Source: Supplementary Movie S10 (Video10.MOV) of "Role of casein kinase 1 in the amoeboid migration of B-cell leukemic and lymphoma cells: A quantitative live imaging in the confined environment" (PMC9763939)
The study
The authors confine human B-cell leukemia and lymphoma cell lines between a dish and an agarose gel, film them live, track their nuclei, and test what inhibitors of casein kinase 1 (PF670462) and of the kinase ROCK (Y27632) do to them.

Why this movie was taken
It is the control for the inhibitor movies. MEC-1 cells, a chronic lymphocytic leukemia line, are treated with the solvent DMSO only. No chemokine is described for this movie. Single panel: phase contrast in grey, with nuclei stained by Hoechst 33342 in blue. One image every 10 s for 120 frames. The printed clock runs from 00.00 to 19.50; although labelled "s", this fits minutes and seconds (about 20 min). Scale bar 50 µm.

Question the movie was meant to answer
How do MEC-1 cells under confinement behave, in position and shape, when no inhibitor is present?

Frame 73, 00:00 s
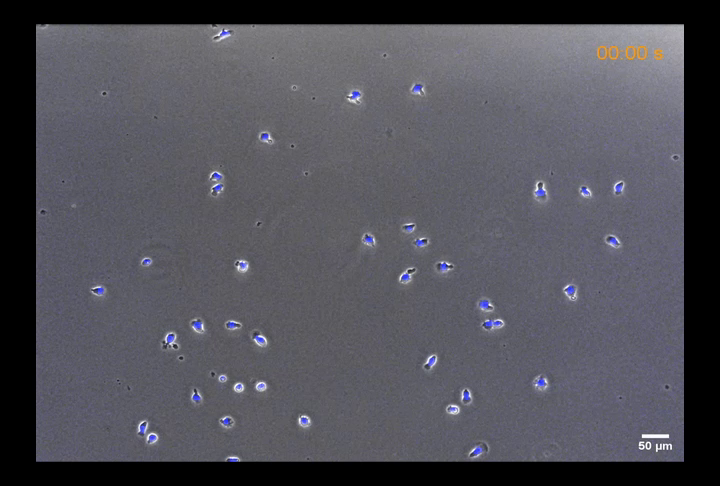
These are MEC-1 cells, malignant B cells of chronic lymphocytic leukemia, pressed between a dish and an agarose gel. In confined leukocytes and other weakly adherent cells, myosin II, activated partly through ROCK, tenses the actin cortex and raises internal pressure. Where the membrane detaches from the cortex or the cortex gives way, cytoplasm pushes out a bleb; a bleb kept at one pole can become a leading protrusion, while rear contraction and friction with the confining surfaces help move the cell. Hoechst binds DNA, so each nucleus marks its cell's position and shows where this bulky organelle sits within the changing outline. With DMSO alone and no described chemokine, the movie probes what the cells do spontaneously, as the baseline for CK1 and ROCK inhibition.

Many of the few dozen scattered cells are already polarized: a blunt, phase-dark lobe free of Hoechst signal extends from a nucleus-containing body, sometimes across a narrow neck. The lobes point in different directions, with no obvious shared orientation. Other cells carry several small bulges, probably blebs competing around the cortex, and a few are round, perhaps less confined, quiescent or unhealthy. One image cannot show which lobes are growing or retracting, or whether they lead or trail, so motility remains to be tested.

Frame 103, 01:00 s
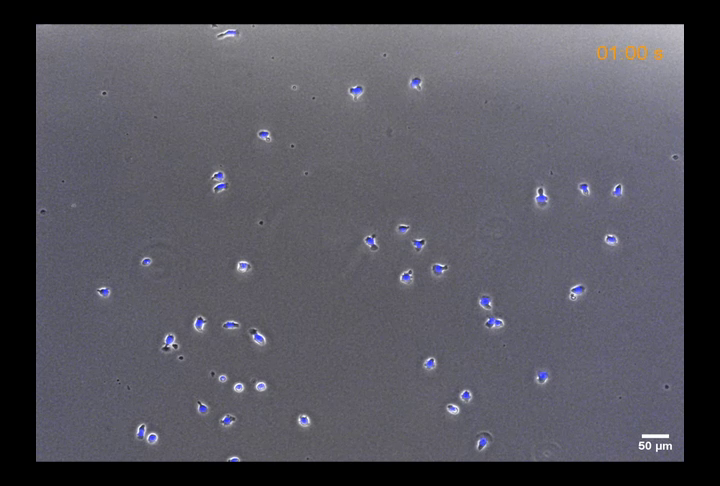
Several MEC-1 cells are now clearly migrating without a described chemokine. They go in different directions while the round cells stay put, so neither drift nor flow explains it. Over this minute about eleven of some forty cells moved 8 µm or more, and the fastest, at lower left, about 24 µm.

In several movers, including that one and the bottle-shaped cell at upper right, the Hoechst-stained body advances away from the narrow, phase-dark lobe. In these cells the lobe trails, resembling the uropod of a migrating lymphocyte, with the nucleus well forward. Myosin II contraction probably pulls this rear in while pressure or cortical flow advances the front. Not all lobes trail: near the lower edge, a dark cap faces the direction of travel.

Elsewhere shape changes outpace travel. One elongated cell shortens almost in place, a long lobe draws back toward its body, and a central cell develops two opposed lobes, perhaps competing poles. The persistently round cells probably lack this polarized contractility.

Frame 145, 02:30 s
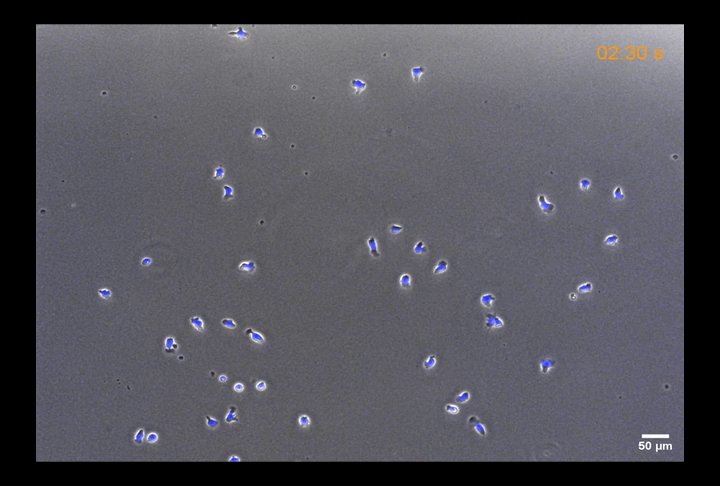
The motile MEC-1 cells keep their polarity while migrating, and others break symmetry or reorient within tens of seconds without a described chemokine. The fastest, two cells near the lower edge, covered about 30 µm in 90 s. One travels with its Hoechst-stained body ahead of the narrow lobe. The other advances behind its phase-dark cap, which supports a nucleus-poor leading protrusion, possibly a stable bleb.

At right, a nearly round cell spreads a dark front, forms a trailing stalk and moves about 25 µm. The central two-lobed cell first stretches into a thin dumbbell, then its upper lobe retracts and the nucleus shifts toward the lower end. One pole has apparently won, probably because actomyosin contraction became concentrated at the other. The bottle-shaped cell bends and veers as its front pushes sideways, its rear lobe still trailing.

Two adjacent cells at upper left move apart. The smooth round cells remain in place and scarcely change shape.

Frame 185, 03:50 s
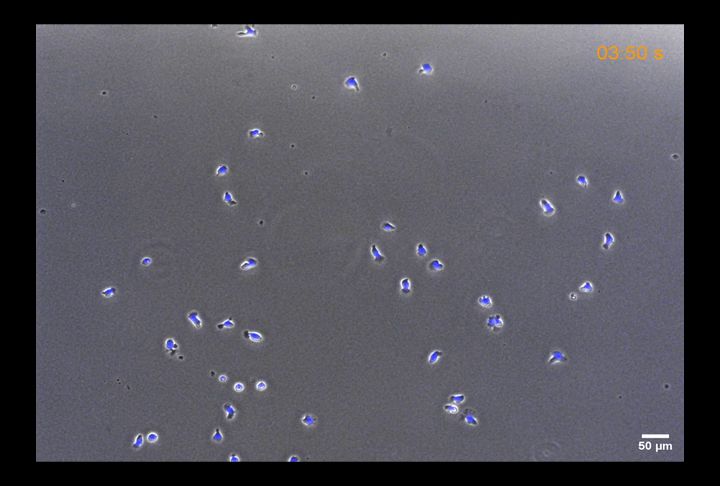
The MEC-1 cells keep moving in independent directions, mostly at similar or lower speeds, but their polarity proves changeable. The right-hand cell that had formed a trailing stalk travels about 25 µm as its dark front fans out and its stalk swings behind the new heading, probably because the contractile rear realigns after the front turns. Near the lower edge, the cell led by a dark cap spreads it into a broad, nucleus-free fan that later looks ragged. Its width suggests a flattened leading lobe, which could be blebbing or actin-driven. This cell closes on two neighbours that have themselves come together, perhaps by chance.

The central dumbbell cell advances toward its winning lower pole, supporting that reading. A many-lobed pair right of centre barely moves, so protrusion without one dominant axis is unproductive.

One formerly smooth round cell near the lower edge turns angular and shifts slightly, so a round state can be temporary; three others stay inert.

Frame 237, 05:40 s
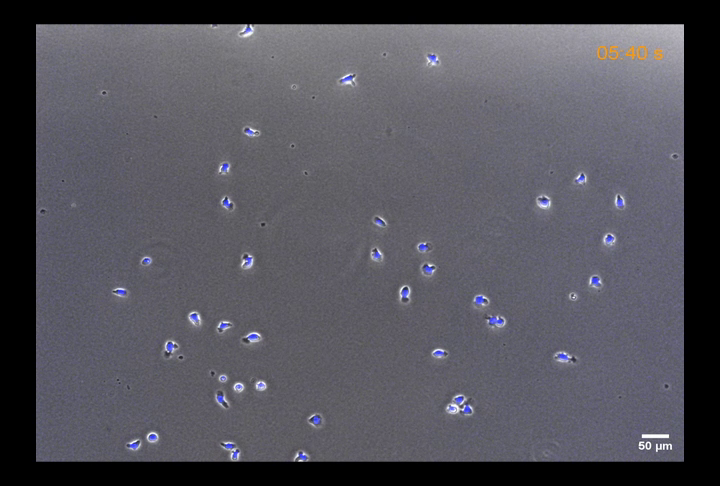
The MEC-1 cells keep cycling between polarized travel and more compact states, suggesting that no external cue holds their polarity fixed. Two cells at lower left move about 27 µm each in opposite directions. One elongates between two phase-dark lobes and advances toward one of them. The other, the fast tailed cell seen from the start, curves round with little loss of speed (about 19 µm/min along its path) and meets a neighbour at the lower edge, its Hoechst-stained body still ahead of its narrow rear.

The central former dumbbell instead stalls, moving only about 2 µm as its leading lobe shrinks, so its winning pole was only temporary. A neighbour below it advances about 14 µm behind a dark lobe, consistent with cytoplasm protruding first and the bulky nucleus following, probably squeezed forward by rear contraction.

The broad fan near the lower edge persists for about a minute, then collapses as its cell joins its two neighbours. Contact may block protrusion, though spontaneous retraction is equally possible. The right-hand cell throws out three prongs, then becomes bipolar, ending in a knobbly lobe. At upper right, one elongated cell shortens almost in place, while the bottle-shaped cell absorbs its rear lobe and shifts about 11 µm back toward it. Most smooth round cells remain inert.

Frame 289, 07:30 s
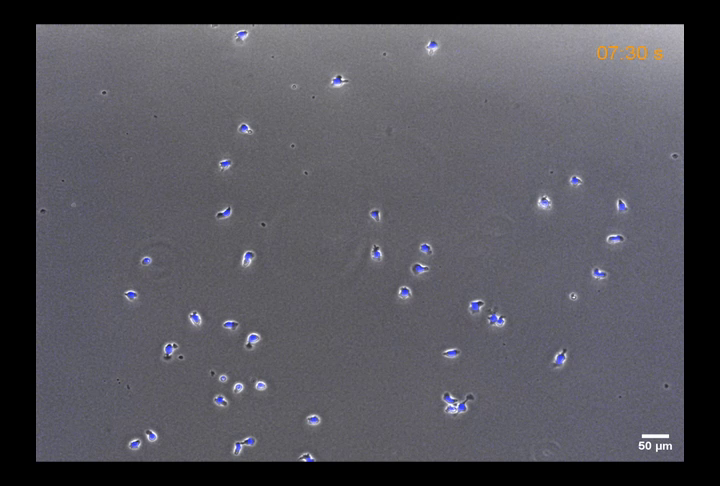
The MEC-1 cells are dismantling and rebuilding their polarity without a described chemokine, and losing an axis costs them travel. The cell at lower right shows the sequence: it draws its knobbly lobe and neck back into the body, passes through a compact state ringed by small, probably competing blebs, then elongates along a steeply different axis, with little net movement. Two central cells are stalled, each moving less than 2 µm: the former dumbbell, edged with small bulges and now carrying a dark lobe only at its once-losing pole, and the neighbour below it, which loses its own leading lobe and rounds up.

Cells with a stable axis progress. The fast tailed cell at the lower edge slides past the neighbour it had met and covers about 40 µm (22 µm/min), its narrow rear the last part to leave, so contact does not stop it. One above the lower cluster and one at far left each move 19–24 µm. A cell right of centre pushes out a dark lobe and its nucleus follows, again consistent with cytoplasm leading.

In the three-cell cluster, two cells extend lobes outward, one on a long neck. Contact therefore does not abolish protrusion, though it may restrict it to free sides. A smooth round cell at lower left elongates with a dark cap, so roundness does not necessarily mean inert.

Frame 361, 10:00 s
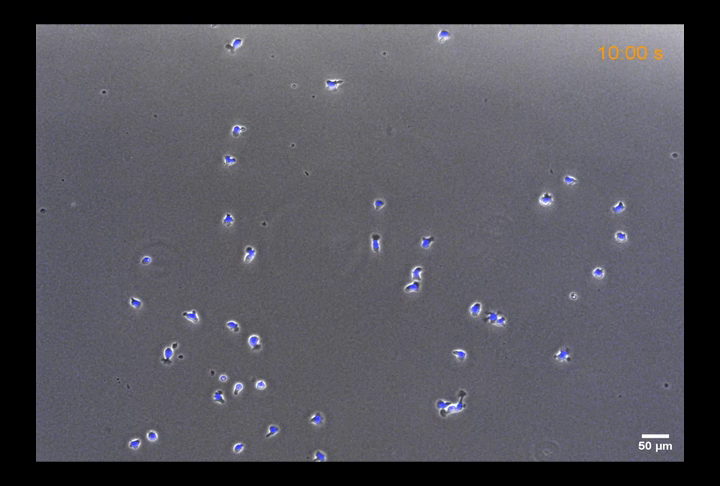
The MEC-1 cells still switch between persistent migration and compact, unproductive states, and stable polarity again goes with distance travelled. The fast tailed cell near the lower edge leaves its neighbour and covers about 48 µm in 150 s (19 µm/min), Hoechst-stained body ahead and narrow lobe trailing, so contact is readily reversible. The central former dumbbell restarts in reverse, advancing about 19 µm toward its once-losing pole behind a dark cap, so a cell can swap front and rear after a stall. The cap forks and is single again by the end, probably one of two competing protrusions winning.

The lower-right cell repeats its cycle, retracting its axis into a body ringed by small bulges with little displacement, probably as cortical contraction becomes evenly distributed. Two elongated cells above it also become compact.

In the three-cell cluster, one cell raises a second stalked lobe before withdrawing the first, yet the group stays put. Two other cells near the centre come into contact, perhaps by chance. The many-lobed pair and most smooth round cells remain in place.

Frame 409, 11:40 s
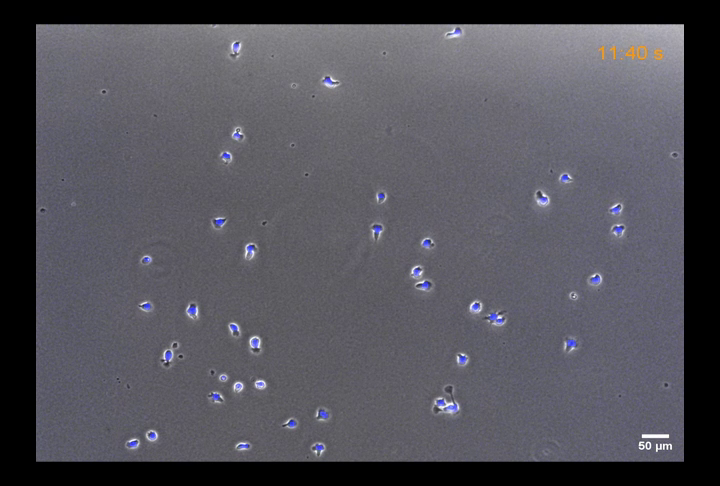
The MEC-1 cells regain directed movement when a compact, multi-lobed state resolves into a single axis. The lower-right cell, which had twice stalled in a ring of small bulges, now spreads a broad front, gathers its opposite side into a tail and travels about 26 µm in 100 s (15–16 µm/min). Competing protrusions are therefore a reversible pause, probably ended when actomyosin contraction concentrates at one pole.

Both modes of travel persist: the fast cell near the lower edge goes another 36 µm with its Hoechst-stained body ahead of a narrow rear, while the central cell that had reversed advances about 27 µm behind its dark cap, now with a thinner tail.

Protrusion alone is not enough. Right of that cell, a neighbour pushes out a dark lobe and withdraws it within about a minute, with little displacement. In the three-cell cluster, the stalked lobe swings across without its body following, perhaps because it lacks traction or its neighbours hold it. In the central touching pair, one cell slides past the other, suggesting weak adhesion.

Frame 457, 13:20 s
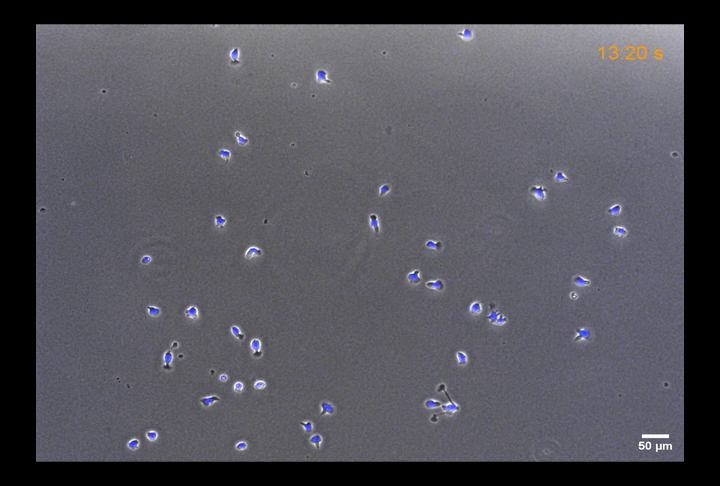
MEC-1 cells with an established axis keep using it for minutes without a described chemokine. The lower-right cell, recently freed from its stalled state, travels another 30 µm or so at about 18 µm/min, its tail still trailing; probably contraction held at the rear reinforces the front. The fast cell near the lower edge covers about 31 µm and nears a neighbour that is itself advancing, while a cell far to the right moves about 28 µm.

The central capped cell slows to roughly 13 µm. Its front narrows and its body elongates, with the nucleus behind a dark tip. Just right of it, the cell that had withdrawn its lobe extends another, keeps it and shifts about 11 µm, so a sustained protrusion can yield travel.

The central touching pair separates, supporting weak adhesion. In the three-cell cluster, one cell stretches outward from its neighbours. The other two, whose outlines merge, carry two stalked lobes roughly at right angles, both pointing to the same side, yet their joint body stays put. Balanced pulls would not explain that, so the lobes are probably poorly anchored. Most round cells remain inert.

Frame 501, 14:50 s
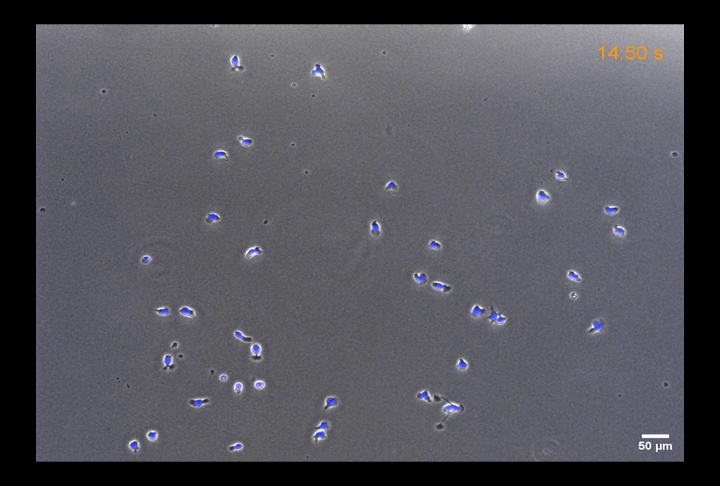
MEC-1 cells with a fixed front-rear axis keep travelling, still without a described chemokine. The lower-right cell covers about 29 µm in 90 s (almost 20 µm/min) with its tail behind it, so its polarity has now lasted over three minutes. Cells near the top show both modes: one moves about 13 µm behind a dark lobe that forks, while another, at upper right, shifts about 10 µm away from its dark lobes and absorbs them, probably by rear contraction.

In the cluster, the outer cell moves about 21 µm away from its partners, so that contact is reversible too. The two cells still pressed together keep their two stalked lobes, which sweep round in the same sense while the joint body moves only about 2 µm. The stalks probably transmit little force, or simply swing as the body turns.

Near the lower edge, the fast cell meets its neighbour and the two flatten against each other, yet it slides along that flank and covers about 23 µm during the minute of contact, its tail still behind it. Contact therefore neither stops it nor erases its polarity. A compact cell at left elongates and moves about 18 µm; several round cells remain inert.

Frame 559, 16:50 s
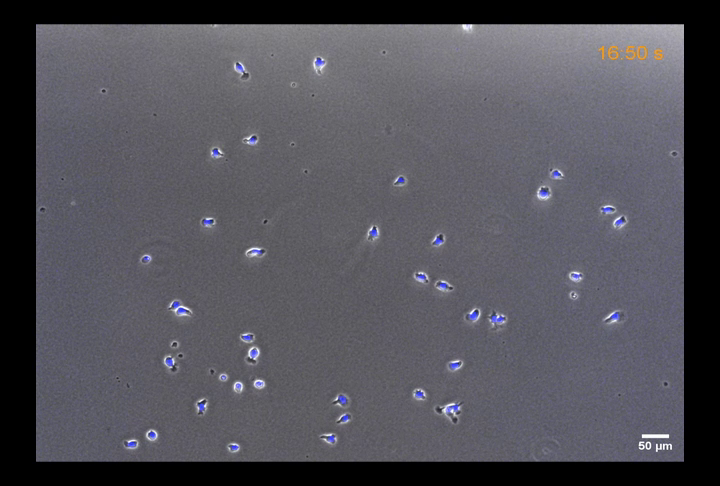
MEC-1 cells with one trailing rear keep outpacing those with competing poles. The lower-right cell covers about 36 µm in two minutes (18 µm/min), its Hoechst-stained body ahead of its tail, so its axis has now lasted over five minutes. Near the lower edge, the fast cell clears its neighbour and travels about 42 µm tail-last (21 µm/min), its usual speed, so the encounter left its polarity intact.

At left, a tailed cell runs about 25 µm into a neighbour, then edges along its side, again suggesting weak adhesion.

Near the top, a forked dark lobe becomes single and its cell follows by about 14 µm. Similarly, an elongated cell at lower left moves its nucleus toward a lobe tip that hardly advances, consistent with rear contraction driving the nucleus into cytoplasm already extended.

A two-lobed cell at lower left instead compacts and re-elongates nearly at right angles, with little displacement. In the cluster, both long stalks shorten while the body stays put, drawing their lobes in, again suggesting poor anchorage; the lower lobe ends stubby and close to the body. Several smooth round cells remain inert.

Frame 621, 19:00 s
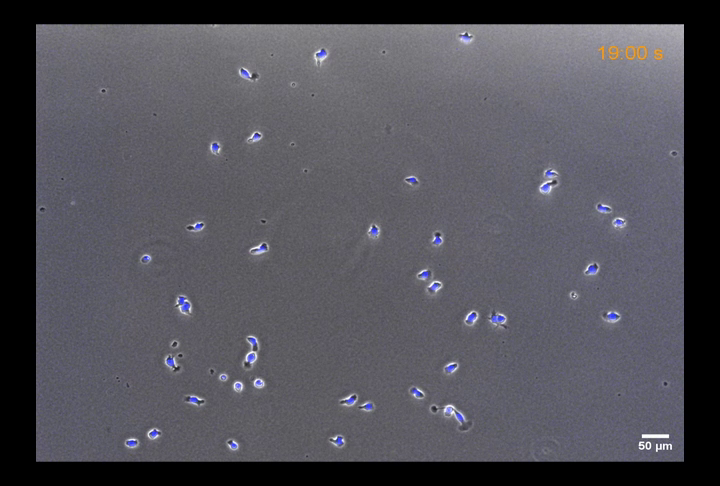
The MEC-1 cells are still trading polarity as the movie nears its end, without a described chemokine. The lower-right tailed runner loses its axis: it absorbs its tail, becomes a compact oval and makes almost no net progress. The cell above it, which had been compact, instead runs about 32 µm (15 µm/min).

Near the lower edge, the fast tailed cell meets another neighbour, slides past it and leaves, covering about 48 µm in 130 s, so contact need not stop a polarized cell.

At upper right, a cell ringed by small bulges merges them into one dark lobe, again suggesting that one protrusion won. The lobe bends sideways where it reaches a neighbour, probably deflected by it, and the body advances only about 11 µm.

In the cluster, the lower lobe, drawn close on its shortened stalk, broadens into a nucleus-free fan, and a nucleus moves about 21 µm toward it and stretches, consistent with a deformable nucleus being pulled or squeezed forward. A lobe that moved nothing on a long stalk can thus lead once it is broad and near the body. The opposite lobe lengthens its stalk again and still moves nothing.

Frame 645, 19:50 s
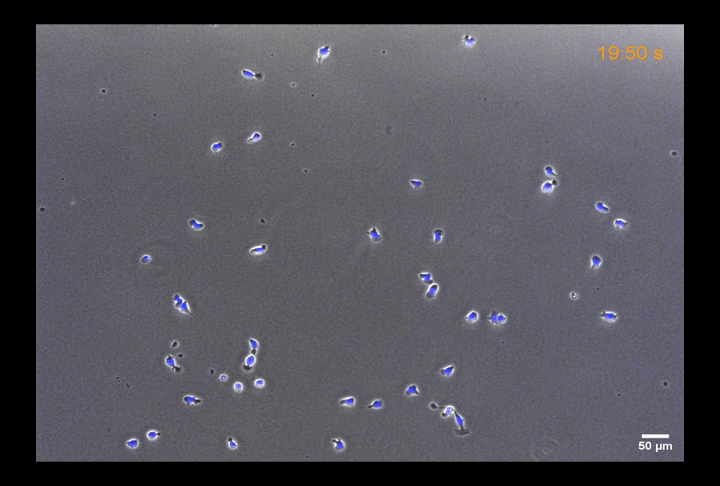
The MEC-1 cells finish as a mixture of polarized runners and compact or stalled cells, so under DMSO with no described chemokine the population does not settle into one state. In these last 50 s the tailed cell that slipped past its neighbour near the lower edge travels another 17 µm or so (about 20 µm/min, its usual speed), and the recently started runner at right covers about 16 µm, both trailing a narrow rear.

Just right of centre, a cell's nucleus lengthens into the stalked dark lobe and the neck disappears while the tip scarcely advances, again consistent with the rear contracting behind cytoplasm already extended. In the cluster, the nucleus behind the fan moves another 7 µm toward it.

At upper right, the lobe bent against a neighbour shrinks to a knob with almost no body movement, so this protrusion failed, perhaps because it was obstructed. The central pair touches again as one cell extends a lobe toward the other. The lower-right former runner has not resumed travel, and the smooth round cells remain inert.

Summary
MEC-1 cells confined under agarose migrate individually, with DMSO only and no described chemokine, and most repeatedly gain and lose front-rear polarity. A cell travels while it keeps one axis. When several protrusions compete or the cell compacts, it stalls, then sometimes re-elongates on a new axis. Actomyosin contraction at one pole, with pressure or cortical flow advancing the other, probably drives this, although neither was labelled.

At 00:00 many cells already carry nucleus-free, phase-dark lobes. By 01:00 several are moving in different directions, ruling out simple drift. The lower-right cell shows the cycle best: it runs at 14–19 µm/min until about 04:00, stalls amid small bulges until 10:00, runs again at 16–19 µm/min until 17:00, then becomes compact. A central cell moves toward one pole until 03:50, stalls, then retraces its path toward the other from 07:30. One tailed cell from lower left is the exception: it keeps its narrow rear and about 20 µm/min for all 20 minutes, ending some 336 µm away after sliding past three neighbours. At 19:50 runners, stalled cells and a few inert round cells still coexist.

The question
The movie answers clearly at the descriptive level. Without inhibitor, most MEC-1 cells change shape within tens of seconds and move in unrelated directions. Nuclei sampled every minute have a median speed of 5.6 µm/min (39 tracks); about a quarter exceed 8 µm/min, sustained runs reach 15–20 µm/min, and about one in eight barely moves. For comparison, zebrafish stable-bleb cells under agarose average 17 µm/min (PMC4328143).

It answers only partly on mechanism. The movie has no actin, myosin or membrane marker and no unconfined comparison, so blebs, ROCK-dependent contraction and effects of confinement are inferred. Measured the same way, companion MEC-1 movies give lower medians, 2.4 µm/min with PF670462 and 2.8 µm/min with Y27632. Under Y27632 several cells have long thin processes rarely seen here, which fits a role for ROCK in retracting the rear; Rho signalling is needed for rear detachment in T cells (PMC2808253). Each is a single, more crowded field, so these differences are suggestive.

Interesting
First, cells travel either with the nucleus-containing body ahead of a narrow rear or behind a nucleus-poor lobe (02:30, 11:40). These may be distinct migration modes or phases of one cycle. I am confident of the geometry, not the meaning. Imaging LifeAct and myosin light chain while tracking nuclear offset would test this.

Second, in the cluster near the lower edge, long stalked lobes swing (14:50) and are drawn in (16:50) while the body stays put. They probably lack anchorage, though neighbours could restrain the body. By 19:00 the shortened lower lobe has become a broad fan with a nucleus moving into it, so lobe shape or distance from the body may decide whether it leads; I am moderately confident. Traction-force or interference-reflection imaging, and laser-cutting a stalk, would test this.

Third, two cells leave stationary, Hoechst-free bodies behind: one at right, touched at 00:00 and abandoned by about 01:30, and one at lower left, from which its slow cell is clearly separated by 14:50. Both bodies were present at 00:00, and a similar dark body lies free beside the second throughout. Cells may shed lobe fragments, but no shedding is seen and debris that cells merely touched is equally plausible, so confidence is low. Membrane and cytoplasmic dyes with annexin V, imaged before contact, would test shedding.

